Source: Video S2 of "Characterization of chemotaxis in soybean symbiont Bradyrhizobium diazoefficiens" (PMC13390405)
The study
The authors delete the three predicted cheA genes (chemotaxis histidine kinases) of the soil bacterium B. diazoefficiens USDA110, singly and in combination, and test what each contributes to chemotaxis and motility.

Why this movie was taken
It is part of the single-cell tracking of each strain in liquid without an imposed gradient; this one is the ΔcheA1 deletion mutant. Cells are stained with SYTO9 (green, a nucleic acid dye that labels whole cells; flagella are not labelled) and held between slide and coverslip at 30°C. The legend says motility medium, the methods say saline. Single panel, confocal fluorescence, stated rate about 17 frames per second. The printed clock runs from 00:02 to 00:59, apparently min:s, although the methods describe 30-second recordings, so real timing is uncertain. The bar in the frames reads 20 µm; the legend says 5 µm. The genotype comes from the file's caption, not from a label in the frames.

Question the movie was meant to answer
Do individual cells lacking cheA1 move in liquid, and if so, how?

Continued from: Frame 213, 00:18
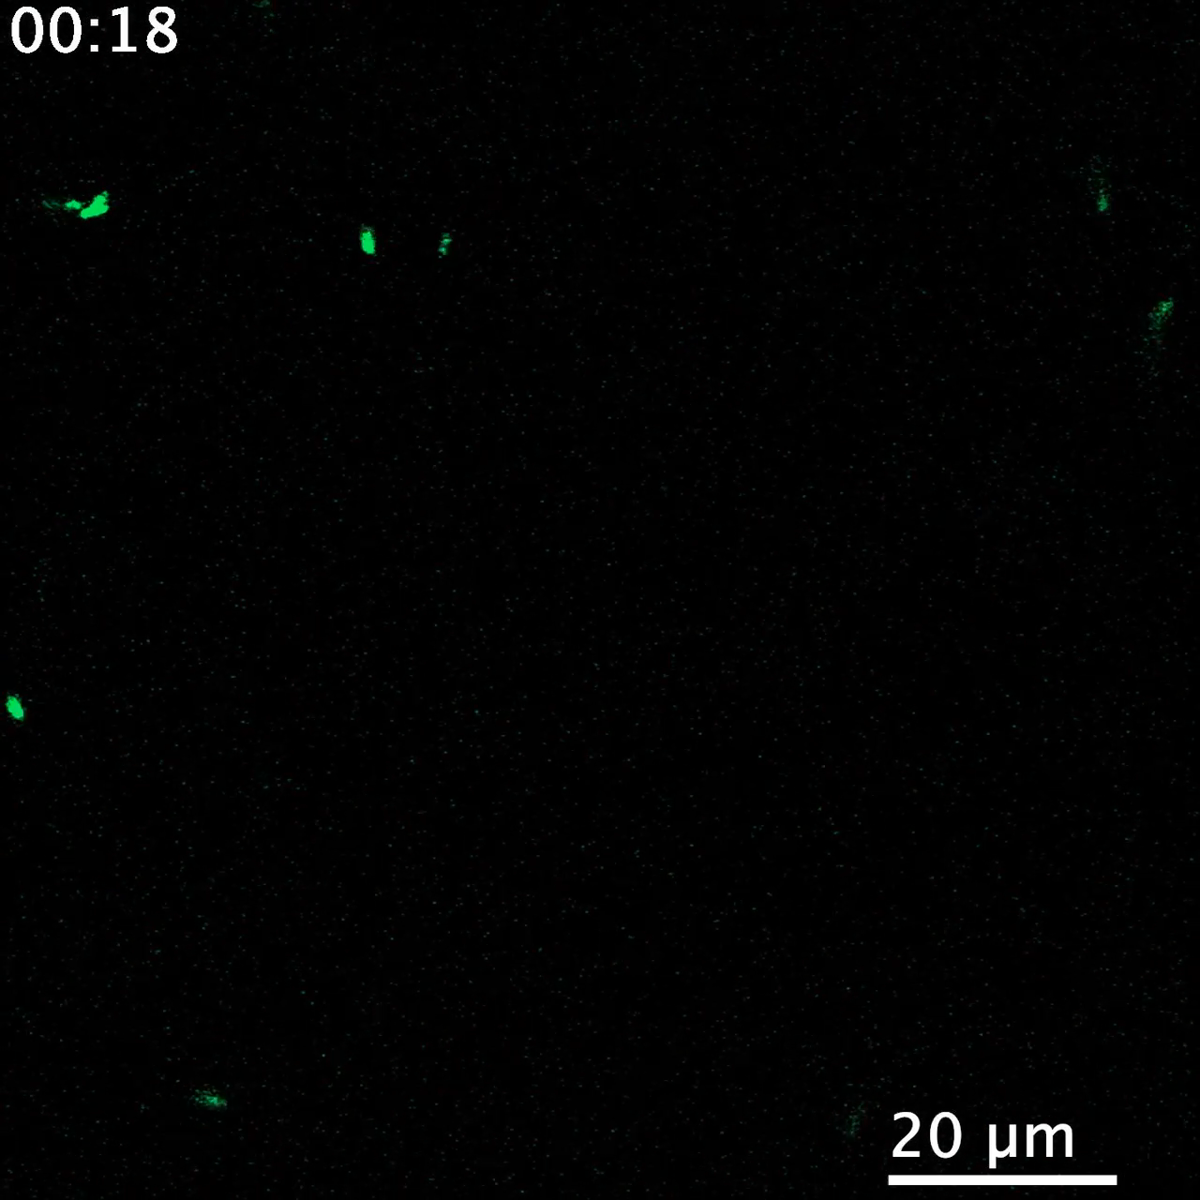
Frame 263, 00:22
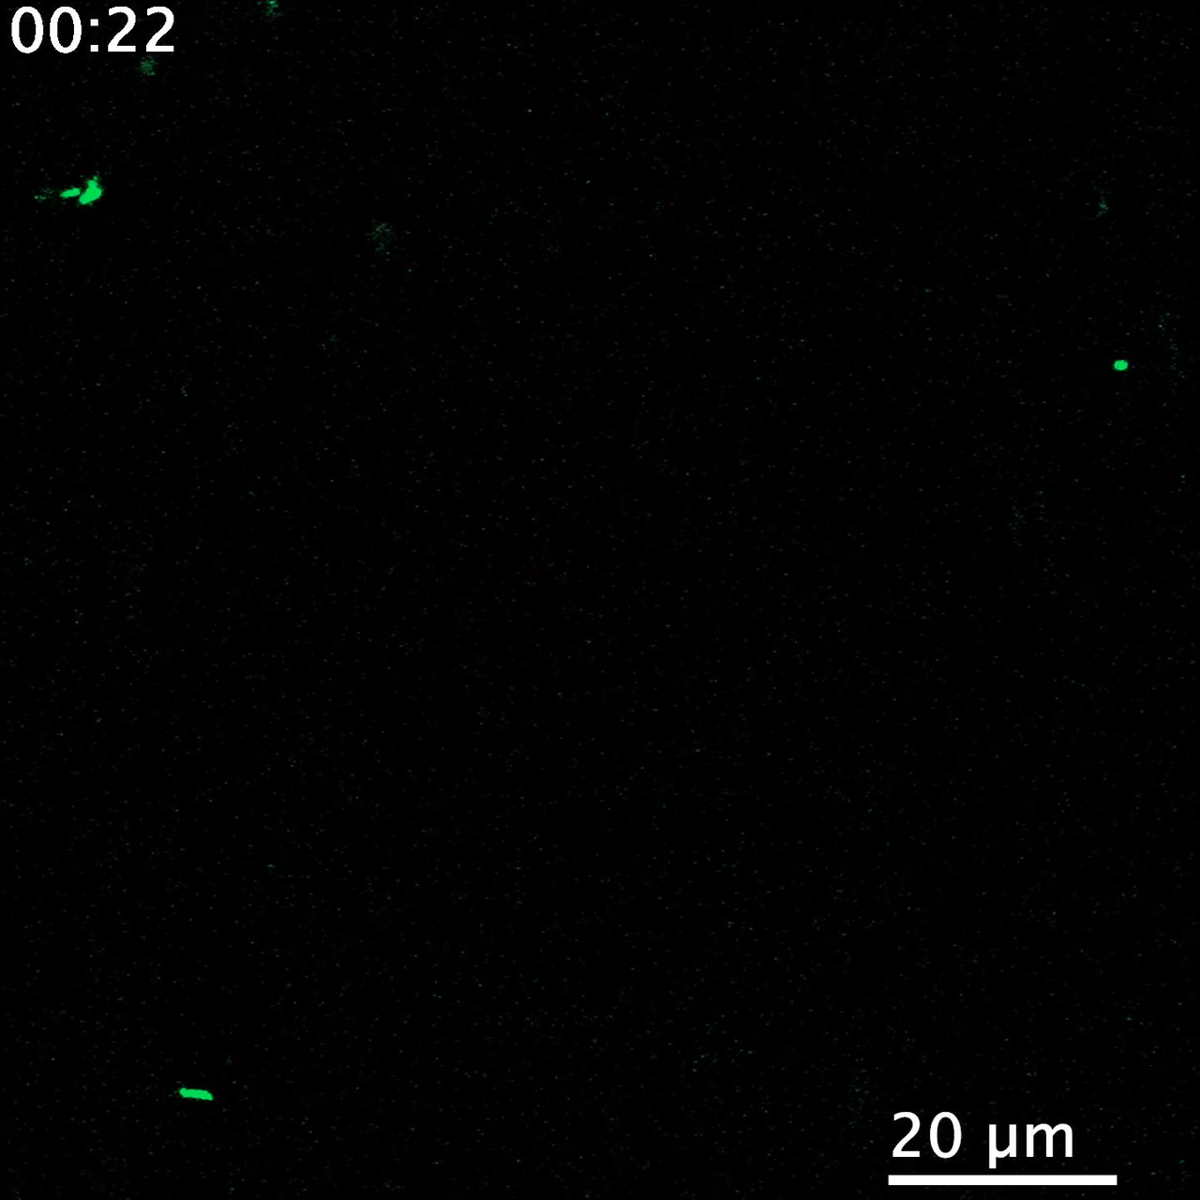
Another ΔcheA1 swimmer now seems to reverse, which would mean that the motor can still switch without CheA1. Near 00:21 a cell at the right swims up and left about 13 µm in under a clock second, at 13–23 µm/s, dims, and is then bright again some 4 µm back along its own path, moving the opposite way at roughly 11 µm/s before it fades in turn. It is almost out of focus at the turning point, so a second cell cannot be excluded. The compact cell seen there is therefore in transit, not passive.

The swimmer that was passing the resident rod continues down and left for about 13 µm at roughly 25 µm/s and fades. The left-edge cell simply leaves the field. Three separate rods appear together at 00:19 and vanish at once, too abruptly for drift, so motors are turning in several cells.

The resident rod fades gradually while shifting about 1.5 µm. The lower-left cell comes into focus, looks compact, then lies side-on at about 3 µm long, consistent with rotational diffusion. The bent body and its companion shift together by about 1 µm, supporting a loosely held cluster.

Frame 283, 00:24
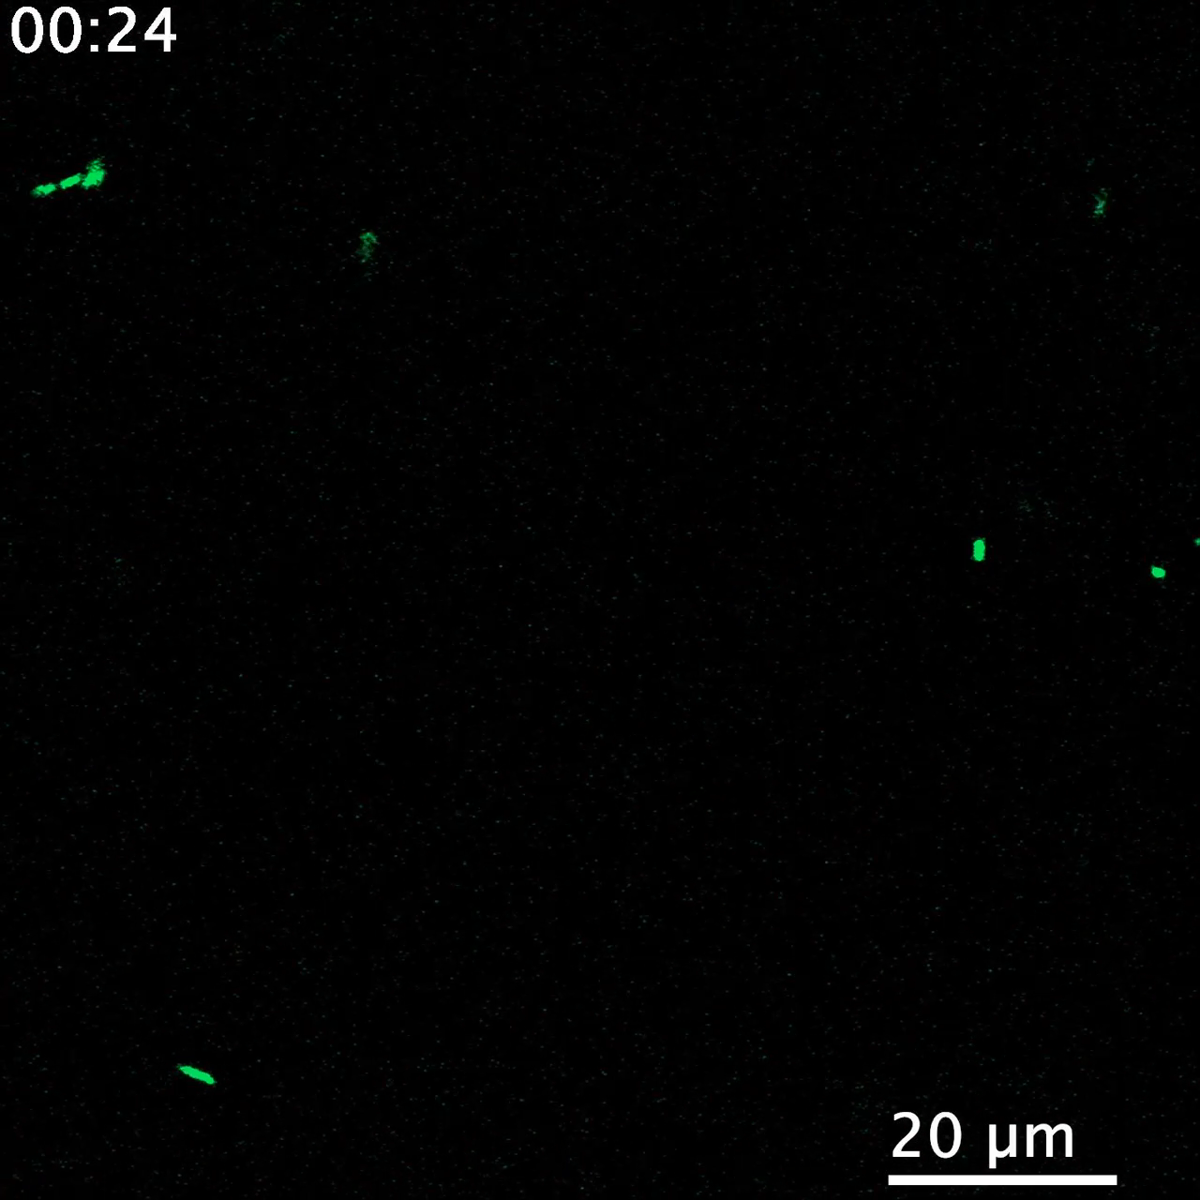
The bent body and its companions now read as at least three ΔcheA1 cells joined in a chain, more than the two I first suggested. A third rod sharpens at the far end as the chain swings into the section, and the units turn and shift together by about 1 µm. Incomplete separation after division or pole-to-pole adhesion could hold them. The small drift suggests no strong net propulsion.

Among single cells, one appears in open liquid on the right at 00:23, dims, and can be followed as a blur that shifts about 5 µm over the next clock second before it sharpens again. That is slow, uneven movement near 5 µm/s, more than diffusion predicts, so it is probably a swimmer idling or working its way through depth. At the right edge another rod enters and covers about 3.4 µm in 0.17 clock seconds, near 20 µm/s, so it is swimming. The cell that turned back at 00:22 fades with little further travel.

The lower-left rod rocks back and forth while shifting under 2 µm, as Brownian rotation predicts.

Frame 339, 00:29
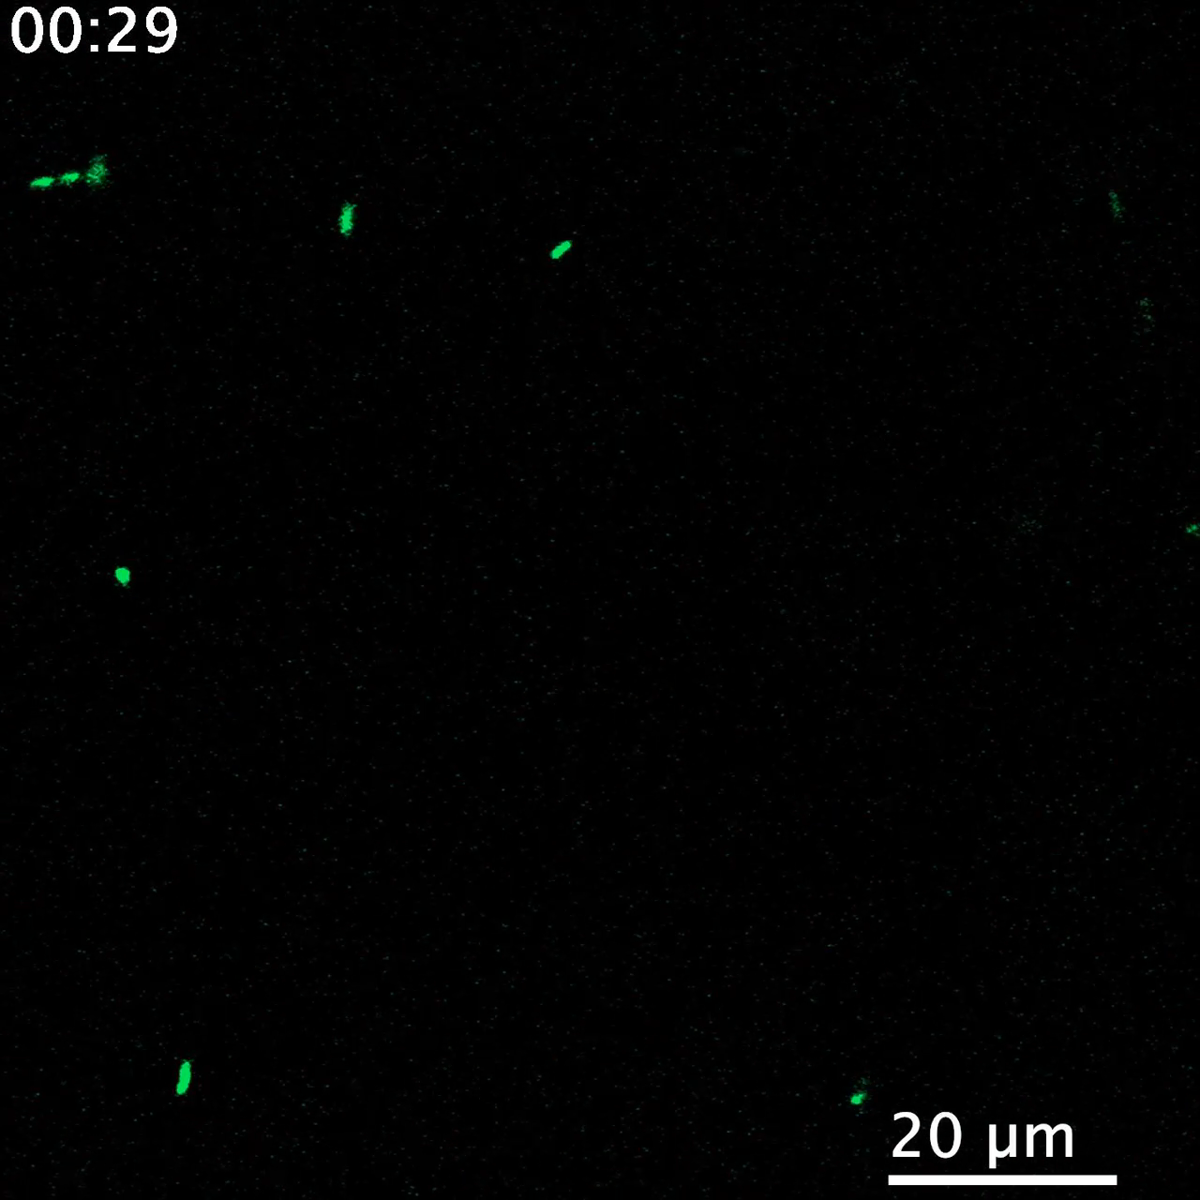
A ΔcheA1 cell makes a long smooth run: the rod that entered at the right edge at 00:24 swims about 22 µm in 1.2 clock seconds, near 18 µm/s by the printed clock and bar, and its course curves steadily by some 70° before it leaves focus. Even speed with gradual curvature fits steady thrust near a surface, where a rotating flagellum and body pull a rod into an arc, more than a motor switch. Another cell runs about 11 µm in half a second at 21 µm/s beside the rod right of the chain. Other swimmers are caught only once.

The residents show slow passive motion beside them. The cell on the left sharpens over about 3–4 clock seconds while shifting only 1–2 µm, then turns from side-on to end-on within about a second. The rod right of the chain returns to focus gradually, drifting about 3 µm, and a lower-right cell sharpens almost in place. Sedimentation plus Brownian drift would do this without flagellar thrust.

The lower-left rod blurs at 00:25, reappears with its tilt reversed, and ends nearly upright, its centre shifting only about 1 µm. Rotational diffusion fits this irregular turning, although a motor twisting a loosely tethered cell is not excluded. The chain dims and recovers as a unit, so its cells remain joined.

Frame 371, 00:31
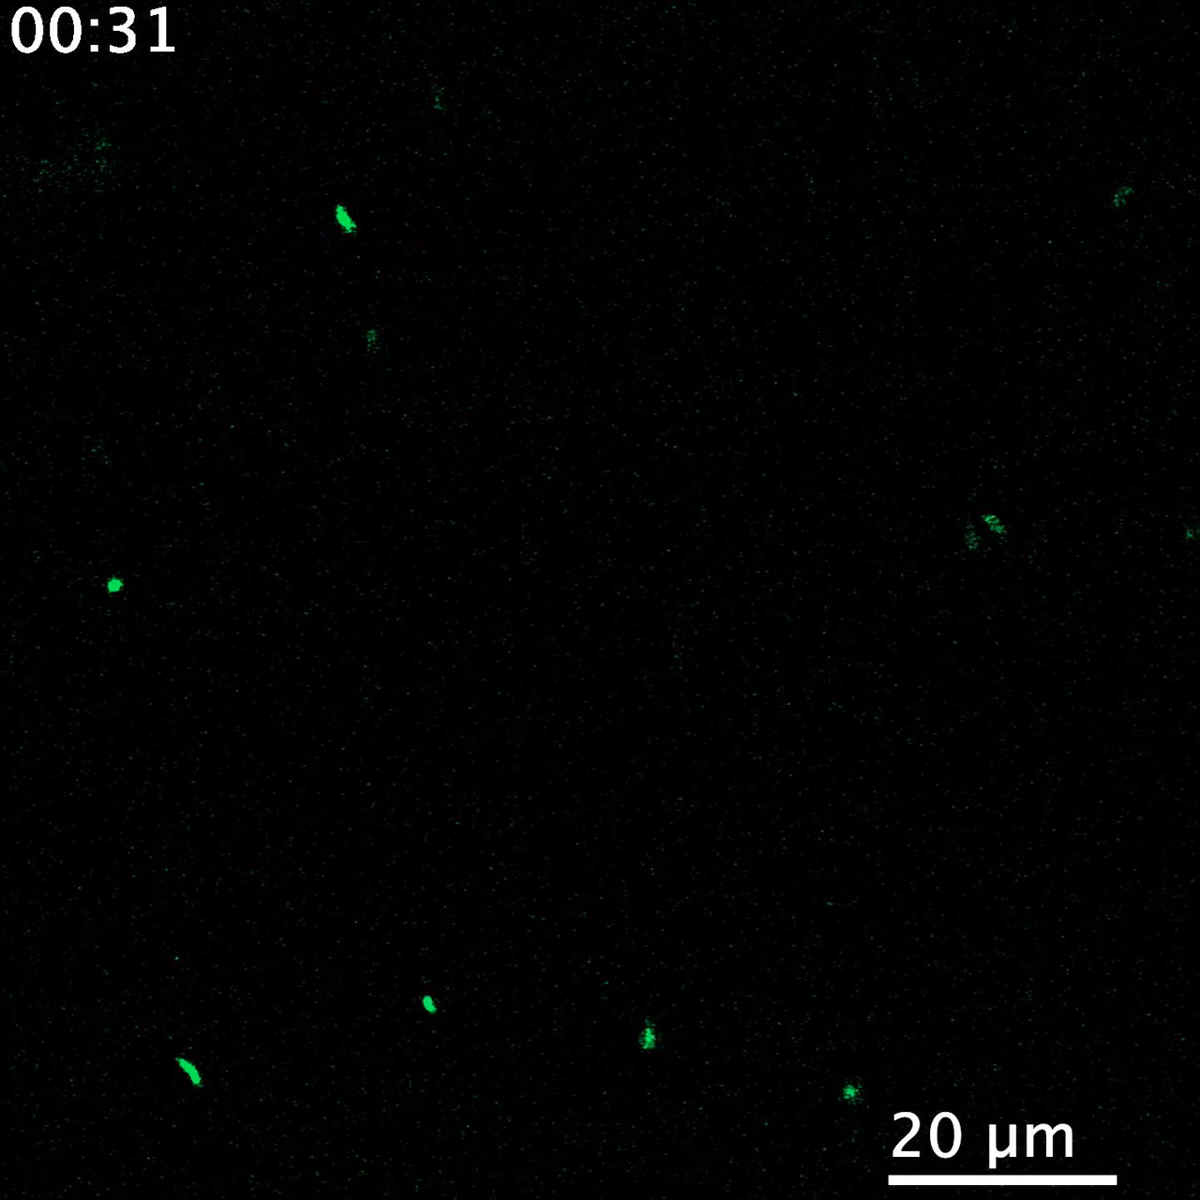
A ΔcheA1 swimmer near the top runs, nearly stops, and then runs on. It moves about 10 µm up and left in half a clock second, near 19 µm/s, then barely shifts for roughly a third of a second, creeps on at 6–9 µm/s, and picks up again to almost 20 µm/s on much the same heading. A pause without a change of course suggests that the motor slowed or stopped and restarted in the same sense, perhaps under the remaining CheA proteins or unaided. The cell is blurred while it pauses, so part of the slowing could be a climb through depth. A cell seen farther left moments later is a different one, since reaching it would need an impossible speed. The cell in the upper centre at 00:29 meanwhile leaves at about 30 µm/s, and two other cells appear abruptly near the bottom by 00:31.

The chain dims as one unit without moving away, so it probably drifted out of focus intact. The lower-left rod reverses its tilt while its centre shifts under 1 µm. The left cell stays compact for over 2 clock seconds while drifting about 1 µm. It may be held by one pole at the glass, or simply be short, since a free rod should soon tip over.

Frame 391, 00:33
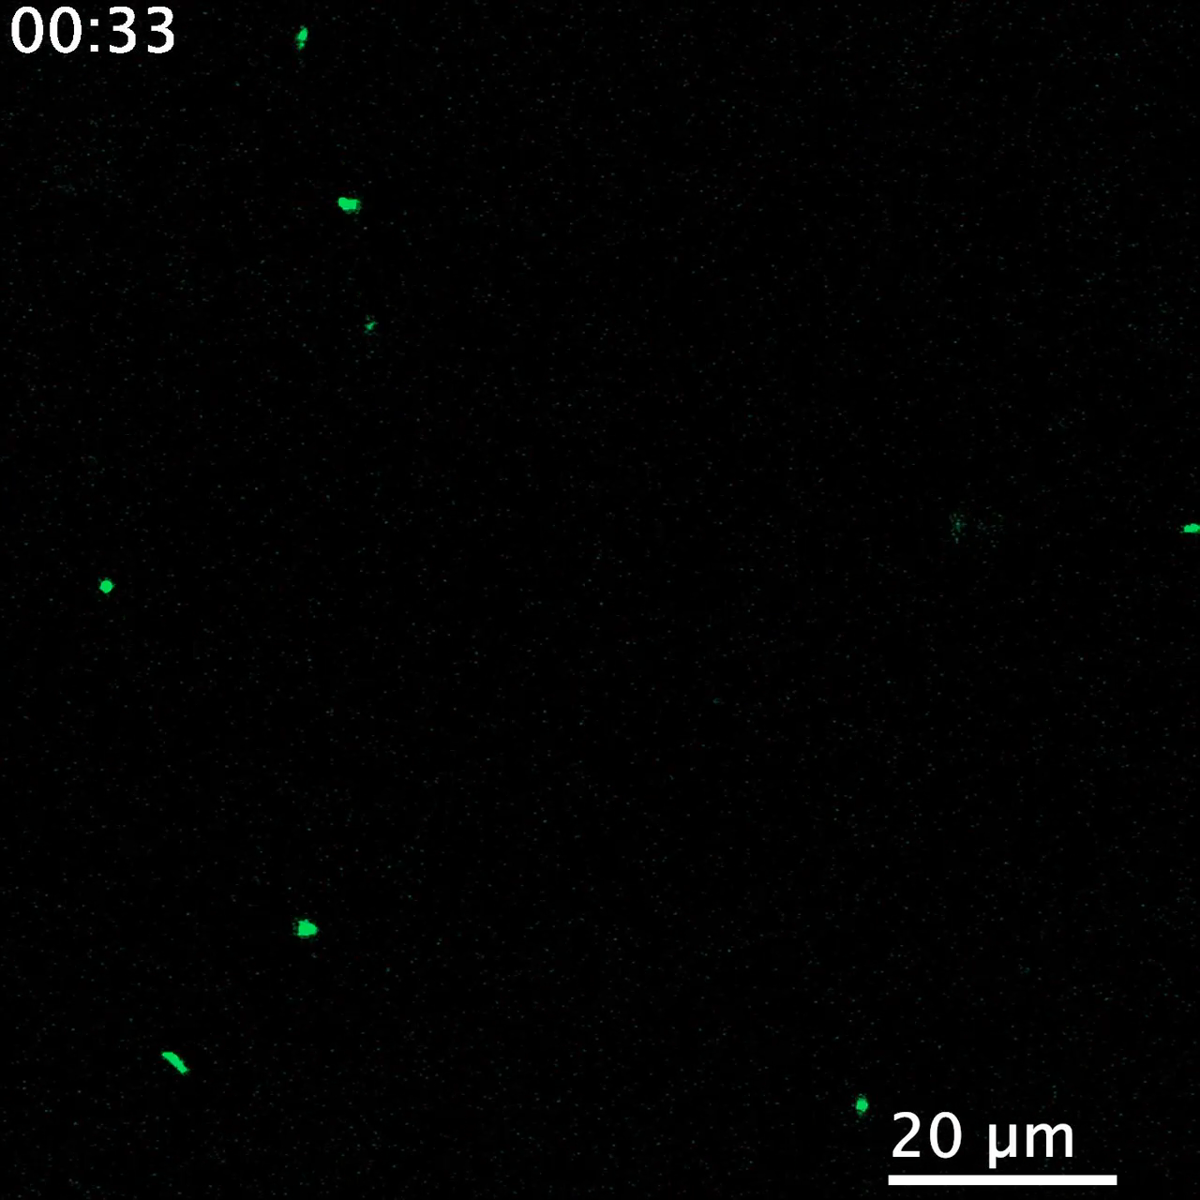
One ΔcheA1 cell runs along a curve and then slows. In the lower left a rod comes into focus near the long-lived lower-left rod and swims up at 17–24 µm/s by the printed clock and bar, its heading curving steadily to the right. In the last two looks it drops to about 11–13 µm/s and its body swings from lengthwise to nearly broadside, but it does not stop. It stays sharp while slowing, so a dive through depth is an unlikely cause; a partial slowing of the motor or drag near the glass would fit, with or without CheA2 or CheA3. Its flagella clearly propel it without CheA1.

Another bottom cell swims even faster: it covers about 13 µm in a third of a clock second while dimming, and a faint profile farther along the same line continues that pace, near 36 µm/s. Its neighbour turns almost in place before leaving. The residents remain passive: the lower-left rod rocks with little net travel, and the upper rod rotates from upright to crosswise while shifting 1–2 µm.

